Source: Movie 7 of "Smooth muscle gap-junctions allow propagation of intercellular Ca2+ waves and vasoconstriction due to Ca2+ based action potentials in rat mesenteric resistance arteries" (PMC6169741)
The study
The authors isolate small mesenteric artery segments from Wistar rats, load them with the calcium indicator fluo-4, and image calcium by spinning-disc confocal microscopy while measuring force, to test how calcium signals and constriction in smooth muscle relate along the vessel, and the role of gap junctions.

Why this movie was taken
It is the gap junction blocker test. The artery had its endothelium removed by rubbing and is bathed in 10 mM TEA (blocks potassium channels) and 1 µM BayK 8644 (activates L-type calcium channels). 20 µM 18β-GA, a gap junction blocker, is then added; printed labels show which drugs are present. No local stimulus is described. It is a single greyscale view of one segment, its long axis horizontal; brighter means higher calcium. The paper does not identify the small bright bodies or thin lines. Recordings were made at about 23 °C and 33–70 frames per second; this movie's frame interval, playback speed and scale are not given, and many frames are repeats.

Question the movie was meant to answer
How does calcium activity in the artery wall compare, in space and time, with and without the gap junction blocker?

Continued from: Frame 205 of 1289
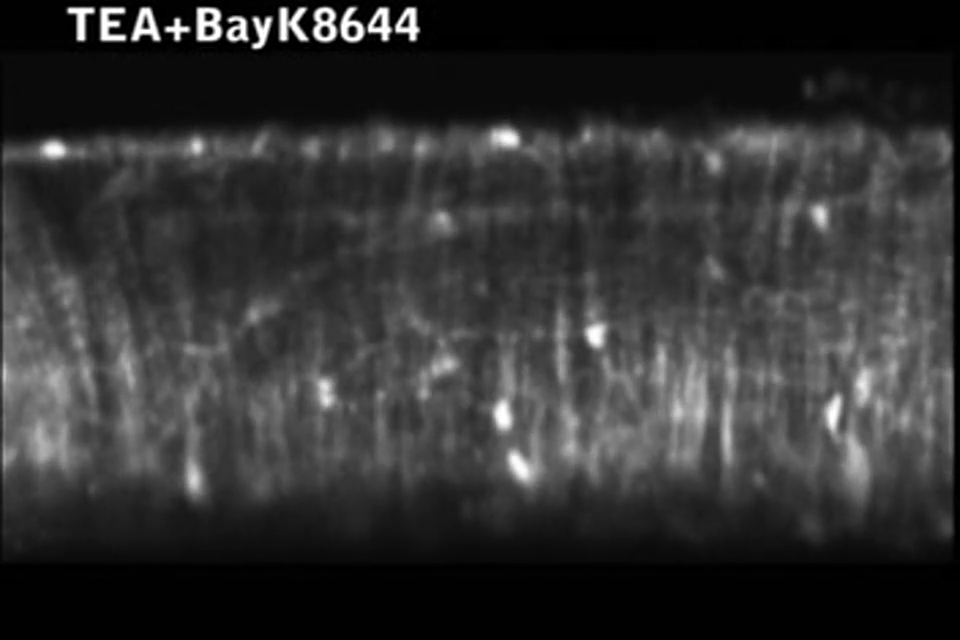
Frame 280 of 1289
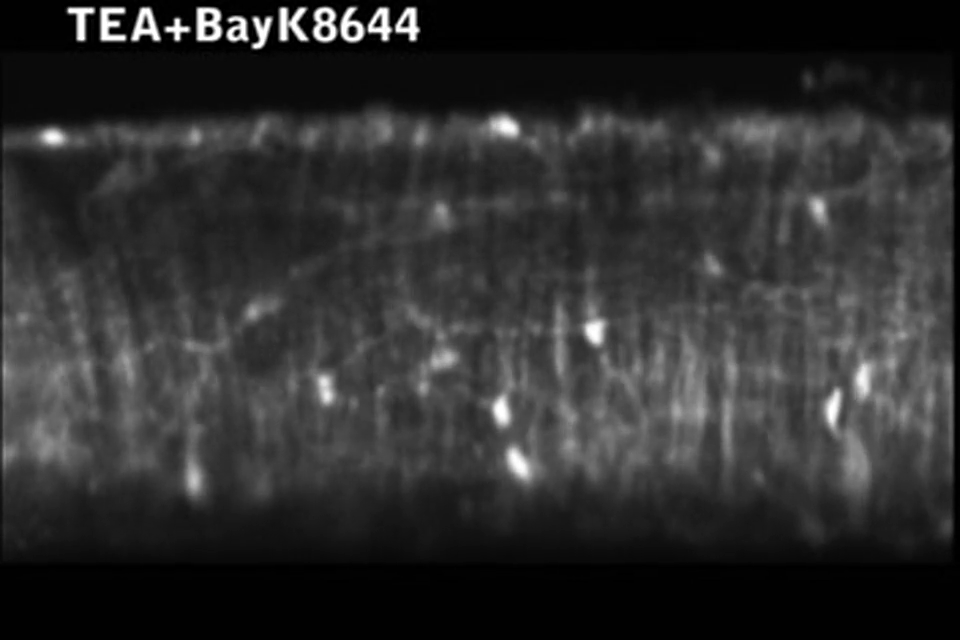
The muscle is now relaxing. The upper wall moves steadily outward along the whole segment, bodies nearer the middle follow by less, and most low bodies drift the same way by about a third as far, so the two sides separate and the graded displacement of the contraction is being reversed. Calcium meanwhile keeps falling smoothly, with the left-hand and low muscle stripes dimming and no cells firing again. Myosin phosphatase has probably overtaken light-chain kinase, so cross-bridges detach and the vessel widens slowly, well after calcium passed its peak.

The oblique thin line becomes clearer still as the vessel widens, so my earlier suggestion that narrowing had brought it into focus looks weak; fading of the muscle around it is a simpler explanation. The absence of new spikes suggests a long recovery after the burst in these drugs, although the reason cannot be seen without voltage.

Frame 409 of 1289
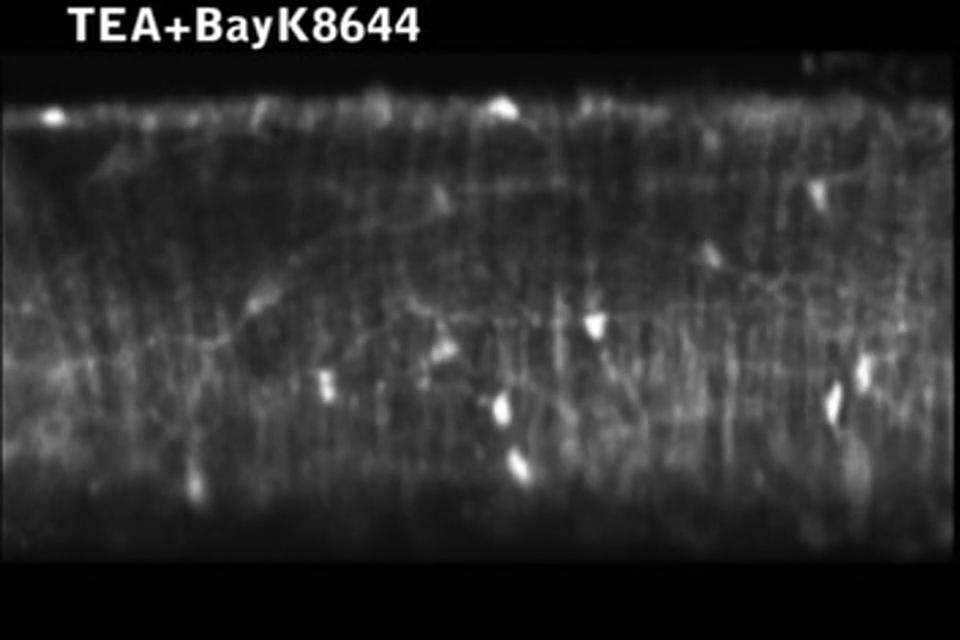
The muscle keeps relaxing while its calcium settles toward rest. The upper wall has travelled well outward, carrying its bodies and the thin line beneath it; bodies nearer the middle follow by less, and the lowest bodies now move the opposite way. The two sides of the vessel are moving apart, which is true widening rather than drift. It is faster early in the interval than late, as expected if the remaining attached cross-bridges become fewer and the stretched wall nears its resting tension.

Calcium falls only a little, mainly in the left-hand and low muscle stripes, while the unidentified bodies keep their brightness. Most of the calcium decline therefore came before most of the relaxation, which suggests that myosin dephosphorylation and cross-bridge detachment, rather than calcium removal, now set the pace. No cell group fires, even locally, so the wall is quiet between events, still without the blocker.

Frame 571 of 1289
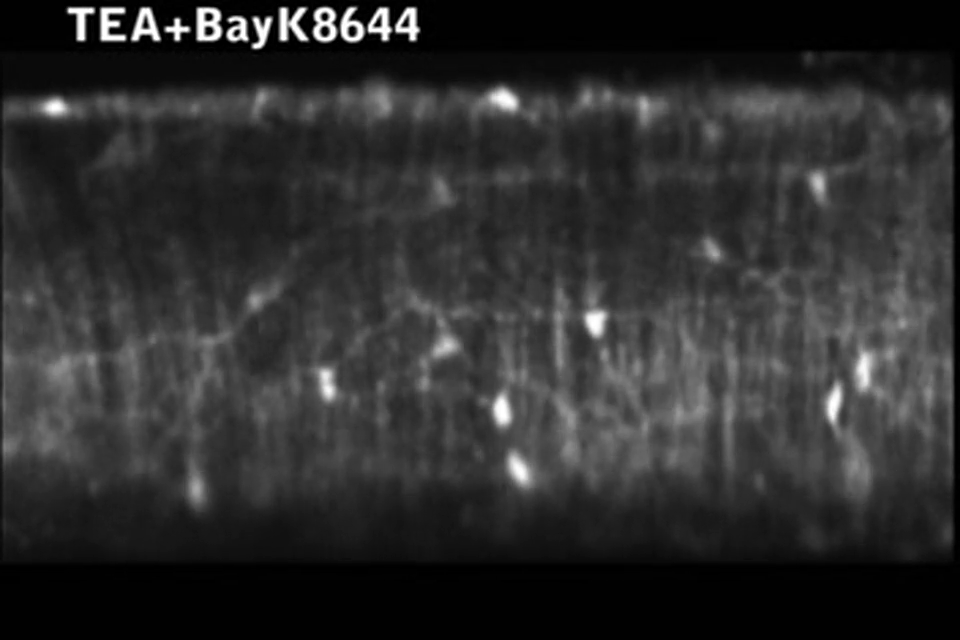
The muscle is still relaxing, slowly, with calcium now close to a steady low level. The upper wall, its attached bodies and the thin line beneath it keep drifting outward, bodies nearer the middle follow by less, and the lowest bodies edge the opposite way. The vessel had therefore not reached its resting width at the last note. Because most stripes barely dim over the same interval, widening is probably limited by slow cross-bridge detachment and viscoelastic recoil of the wall rather than by calcium removal.

One small exception develops: a narrow spot in the upper wall, right of the middle, brightens gradually, most clearly late in the interval, while its neighbours hardly change. Its rise takes tens of frames, whereas the burst lit cells within a few, so a regenerative L-type spike is unlikely. It may be a single muscle cell, seen edge-on, slowly raising its calcium alone, perhaps by store release. Alternatively, the moving wall may have carried a brighter structure into focus. No other cells follow, so the segment as a whole remains between events.

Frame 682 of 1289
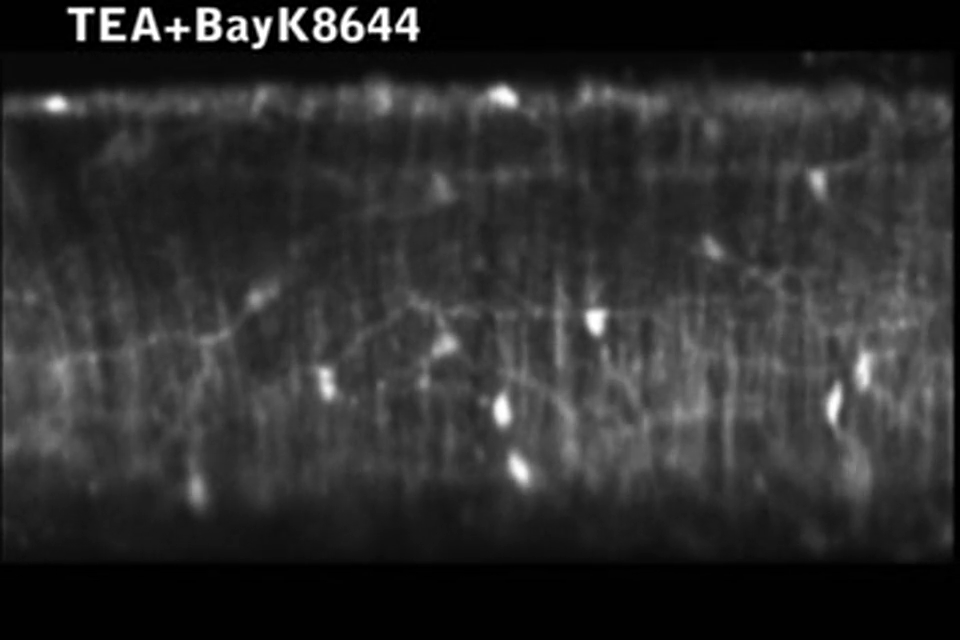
The muscle's relaxation has slowed almost to a stop, but not at the width it started from. The upper wall and its attached bodies drift outward by only a very small amount, and the stripes barely dim. Compared with the quiet state before the burst, the two sides of the vessel remain closer together by about a quarter of the full narrowing, and the stripes are slightly brighter. Some myosin may still be phosphorylated because calcium sits a little higher, or slow viscoelastic recoil may be unfinished; more dye packed into a narrower wall could also explain the extra brightness.

The narrow spot in the upper wall, right of the middle, fades gradually back toward the level of its neighbours. The wall moves little meanwhile, so a slow calcium rise in one cell is plausible, though a small change of focus is still possible. Nothing spread from it. If it was a muscle cell, its calcium may have come from stores without much depolarisation.

No group fires again, so the pause after the whole-segment burst is long, still without the blocker.

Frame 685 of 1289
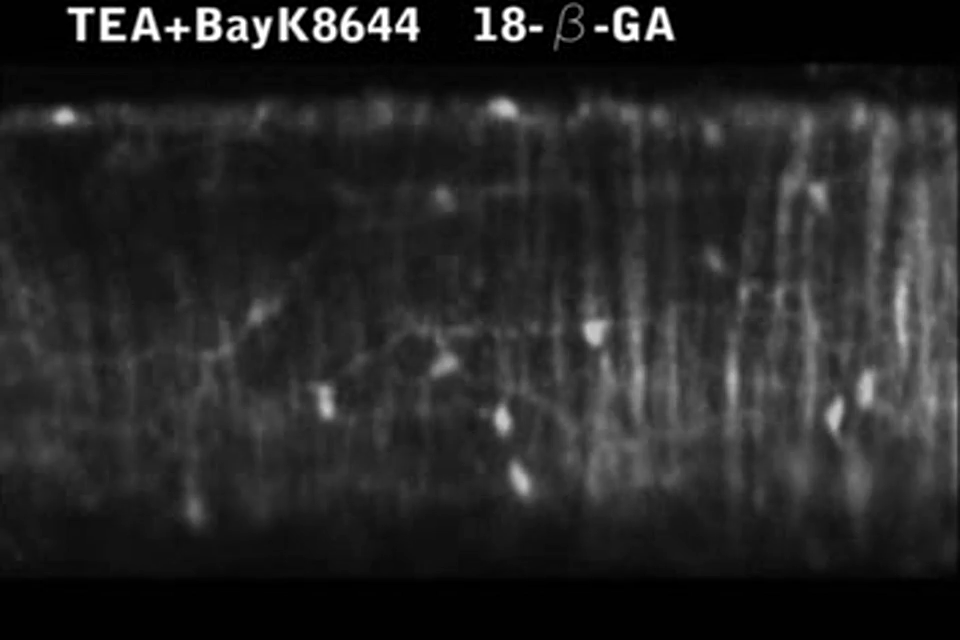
The gap junction blocker is now present, and the muscle shows a mosaic: in the right half, individual narrow cells hold high calcium beside neighbours that stay dark, while cells in the left part remain dim. The recording has been cut here, so an unknown time has passed and I did not see these cells light up. The whole vessel, including the low bodies that stayed fixed during contraction, sits in a shifted position, so this is repositioning, not narrowing.

During the unblocked event, bright cells belonged to a contiguous band that soon took in the segment. Isolated active cells would fit lost electrical coupling: TEA and BayK 8644 still let a cell open its L-type channels, but its current no longer brings neighbours to threshold. Several cells glow along much of their visible length, which suits membrane-wide entry, although stores could contribute. One moment cannot exclude an early stage of a shared event, and 18β-GA may also act directly on channels.

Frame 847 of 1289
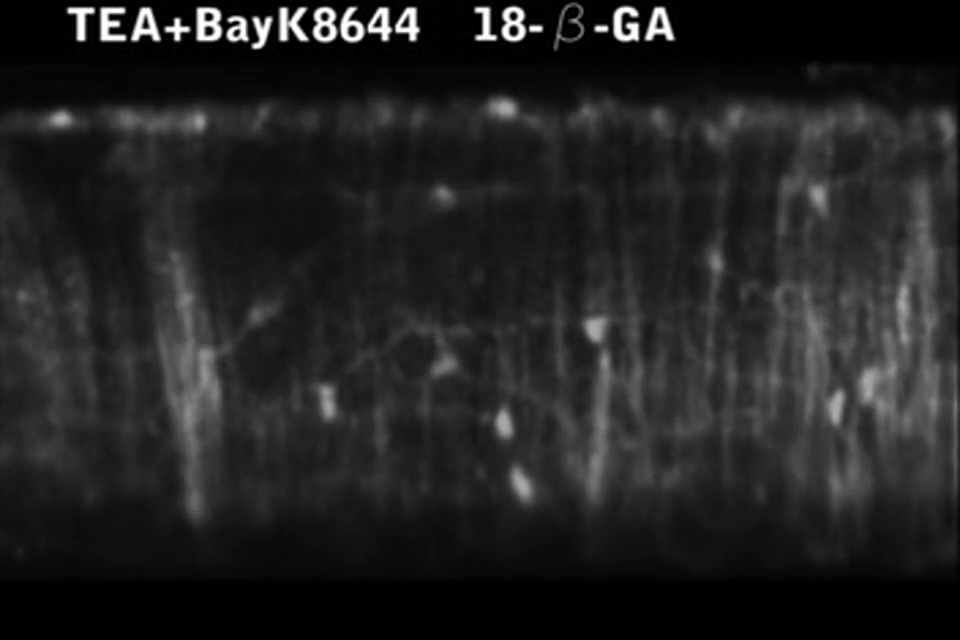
With the blocker present, the muscle fires in separate small groups and single cells at different times, so the mosaic was not the early stage of a shared event. A short strip under the upper wall just right of the middle fires first. A compact band at the left end follows, while cells near the right end fire repeatedly. A lone narrow cell left of the middle is next, then a second left-hand band, together with the upper wall at the same position along the vessel, and finally a narrow cell right of the middle. Each rises abruptly and fades slowly, and the dark muscle between the two left bands never joins in.

Individual cells therefore still seem able to spike, probably through L-type channels, but activity stops at sharp borders. Lost current spread would explain this. The multicellular bands suggest some coupling survives locally, perhaps around the circumference, though shared excitability is possible.

The wall answers locally. After the second left band fires, bodies and lines low in that band move toward the lumen and the nearby upper wall shifts slightly inward; structures near the active right end also draw together. The quiet middle does not narrow. Scattered cells can therefore shorten, but their pull stays weak and regional.

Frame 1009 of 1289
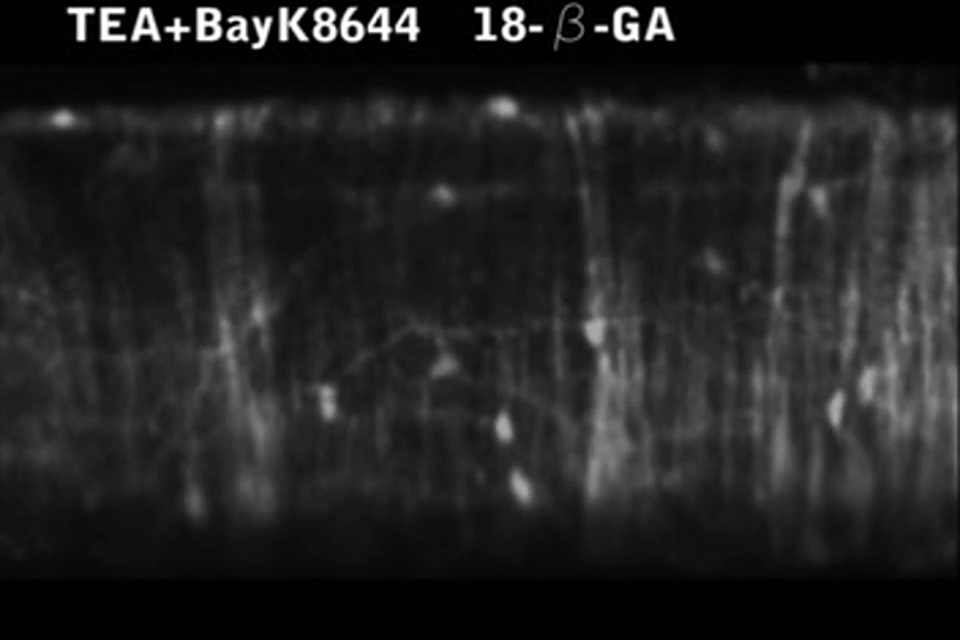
With the blocker present, the muscle keeps firing in a patchwork, and the active cells change. The left-hand band and the lone cell right of the middle fade slowly. A band immediately to the right of that left one then fires abruptly, including the upper wall at the same position, while the fading band does not rise again. These cells had stayed quiet when their neighbours fired, so the border probably reflects weak current spread, though the first band's silence now could also be refractoriness.

Right of the middle, recruitment is stepwise: one narrow cell rises, then several beside it, the earlier lone cell among the last, and later a strip reaching the upper wall. These steps are many frames apart, whereas the unblocked muscle lit the whole segment in a few. That delay suggests weak residual coupling, or independent firing close in time.

Right-end cells fire repeatedly and out of step, so that end stays bright on average without rising further, while muscle between the groups remains dark. The slight narrowing at the left deepens as the first band's calcium fades, then starts to ease, and the right end stays drawn in. The quiet middle widens slightly, so shortening follows local activity, with the delay seen before the blocker.

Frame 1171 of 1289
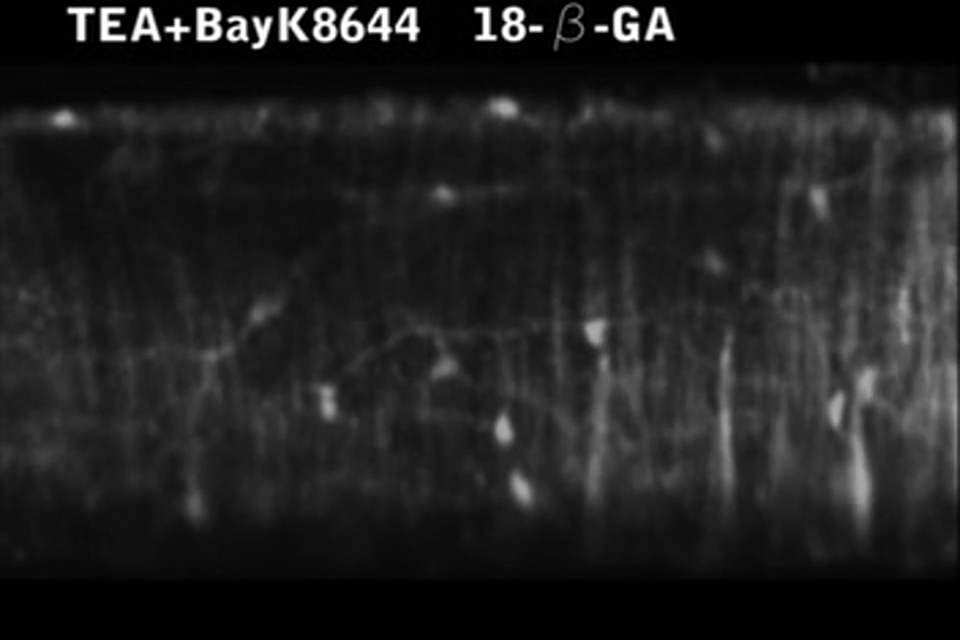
With the blocker still present, the muscle's small groups recover and the firing shrinks mostly to single cells. The left-hand band and the strip right of the middle fade slowly, while a cluster near the right end rises early and then fades too. Three narrow cells then fire abruptly in turn: one low beside the bright bodies near the right end, a lone cell in the dim gap to its left, and finally one within the strip right of the middle.

The lone cell is the clearest case: it lights up as a thin, tapered stripe and stays bright while muscle on both sides remains dim. Those neighbours had not clearly fired in this interval, so refractoriness is a weaker explanation than current failing to reach them, though 18β-GA might also lower their excitability.

The last cell lies where a group fired earlier, but now fires without it for many frames. Shared firing in that group is therefore not immediate, which suggests weak residual coupling or coincidence. No new narrowing appears: the left end, which had narrowed slightly after its bands fired, eases back as its muscle falls silent, while the active right end stays slightly drawn in.

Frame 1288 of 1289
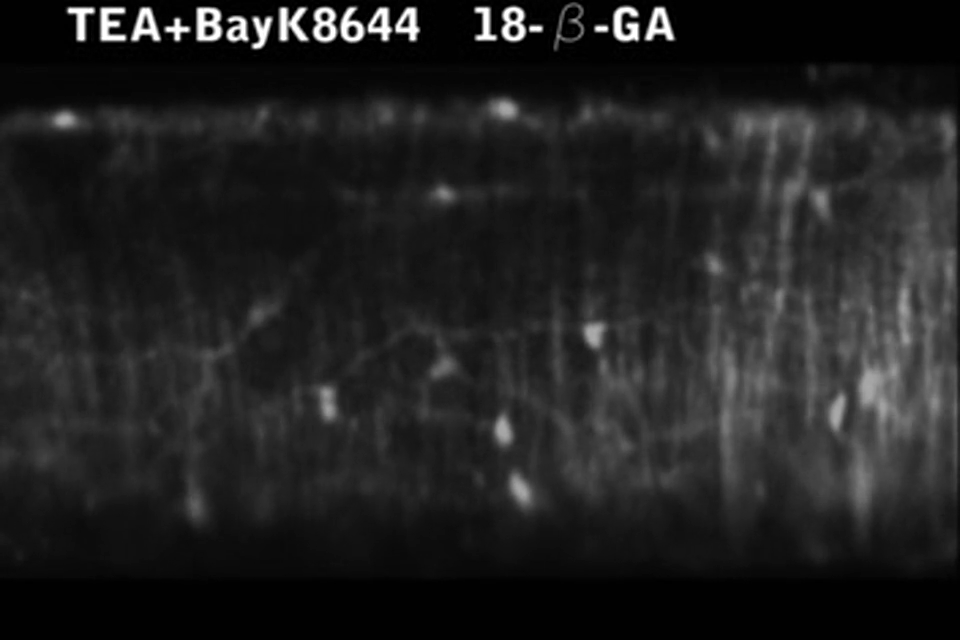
With the blocker still present, the muscle recruits small neighbourhoods in the right half while the left half stays dim. The cell right of the middle is joined first, by a few adjacent cells. Cells beside the formerly lone cell then fire abruptly, and a narrow strip lights up to the upper wall; a few more to its left follow, and part of this group rises a second time soon after. Each cell had been bright alone for many frames before its neighbours joined, whereas the unblocked segment recruited fully within a few. Their neighbours were evidently excitable, so delayed, weak current spread through residual junctions is likely, though independent firing remains possible.

These groups then fade slowly, and late on, a few narrow cells just right of the strip rise modestly, again in sequence. The wall shows no clear new narrowing here; structures near the right end mostly shift together.

Across the movie, a burst of waves that engaged and contracted the whole segment has given way to asynchronous patches that tighten the wall only slightly and locally. That supports gap junctions synchronising the muscle, but one vessel and direct 18β-GA effects on channels limit the inference.

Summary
Smooth muscle cells wrap this artery. Depolarisation opens their L-type channels, and the calcium that enters activates myosin. Before the blocker, the muscle was quiet at frame 1. A middle band fired by frame 19, and the wave reached both ends of the visible segment by frame 25, probably through current spreading between cells, with TEA and BayK 8644 favouring regenerative spikes. Two smaller rises followed before calcium had fallen far, at frames 31–34 and 43–46; the third ran from right to left. Calcium then fell smoothly, yet the wall kept moving inward until about frame 170 and stayed narrow until about frame 205. It then relaxed slowly. At frame 682 about a quarter of the narrowing remained, and no further whole-segment event had come.

With 18β-GA (frames 685–1288), single cells and small groups fired at different times, each rising abruptly and fading slowly, while neighbours often stayed dark. The wall narrowed only slightly and locally, near the active left and right ends, while the quiet middle did not narrow. Frames are the only clock, because interval and playback speed are unknown.

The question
Without the blocker, calcium activity was a burst of three waves that each engaged the whole segment within a few frames (frames 19–46), decayed along it together, and was followed by quiet. With it, activity was a mosaic: narrow cells and sharply bordered groups fired asynchronously (frames 685, 847, 1009, 1171, 1288), and when neighbours joined, they often did so many frames later. The movie answers the descriptive comparison clearly, though only one unblocked burst is shown.

It answers the cause only partly. Lost electrical coupling fits best, because cells can still fire. However, this is one vessel with a cut of unknown length, no voltage record and no washout in the recording. 18β-GA also acts elsewhere: 30 µM is reported to block calcium currents in rat mesenteric muscle cells, and in the endothelium of mesenteric arteries the drug inhibits IP3-evoked calcium release and depolarises mitochondria [PMC9328419]. Reduced excitability could therefore contribute. Absolute brightness should not be compared across the cut.

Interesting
1. About two-thirds of the upper wall's inward travel came after calcium had begun to fall (frames 49–170). Slow myosin dephosphorylation, or calcium still above threshold, could explain this. I am confident of the order, though less so of the mechanism, and saturation hides part of each peak. Simultaneous force and ratiometric calcium, with myosin phosphorylation assays or Rho-kinase inhibition, would test it.

2. Under the blocker, some lone cells were joined late by small groups, and some bands included the upper wall (frames 847–1288). Residual coupling, perhaps stronger around the circumference than along the vessel, is plausible; I am moderately unsure. Dose series, paired-cell recordings, dye transfer and connexin-specific blockade could separate it from chance firing.

3. Local firing still moved the wall: the lower left drew inward after its band fired (frames 793–931), by roughly an eighth of the earlier full narrowing, then eased. Synchrony may therefore set how much, rather than whether, the vessel constricts. I am fairly confident of the movement, less of its size. Diameter measured at many positions alongside calcium would test this.

4. Narrow stripes stayed dark throughout the whole-segment burst (frames 22–61). They might be cells that do not fire, poorly loaded cells, gaps, or folds near the left end. My confidence that any is an unresponsive cell is low. Membrane and nuclear stains, followed by high-potassium depolarisation or ionomycin, would distinguish these.

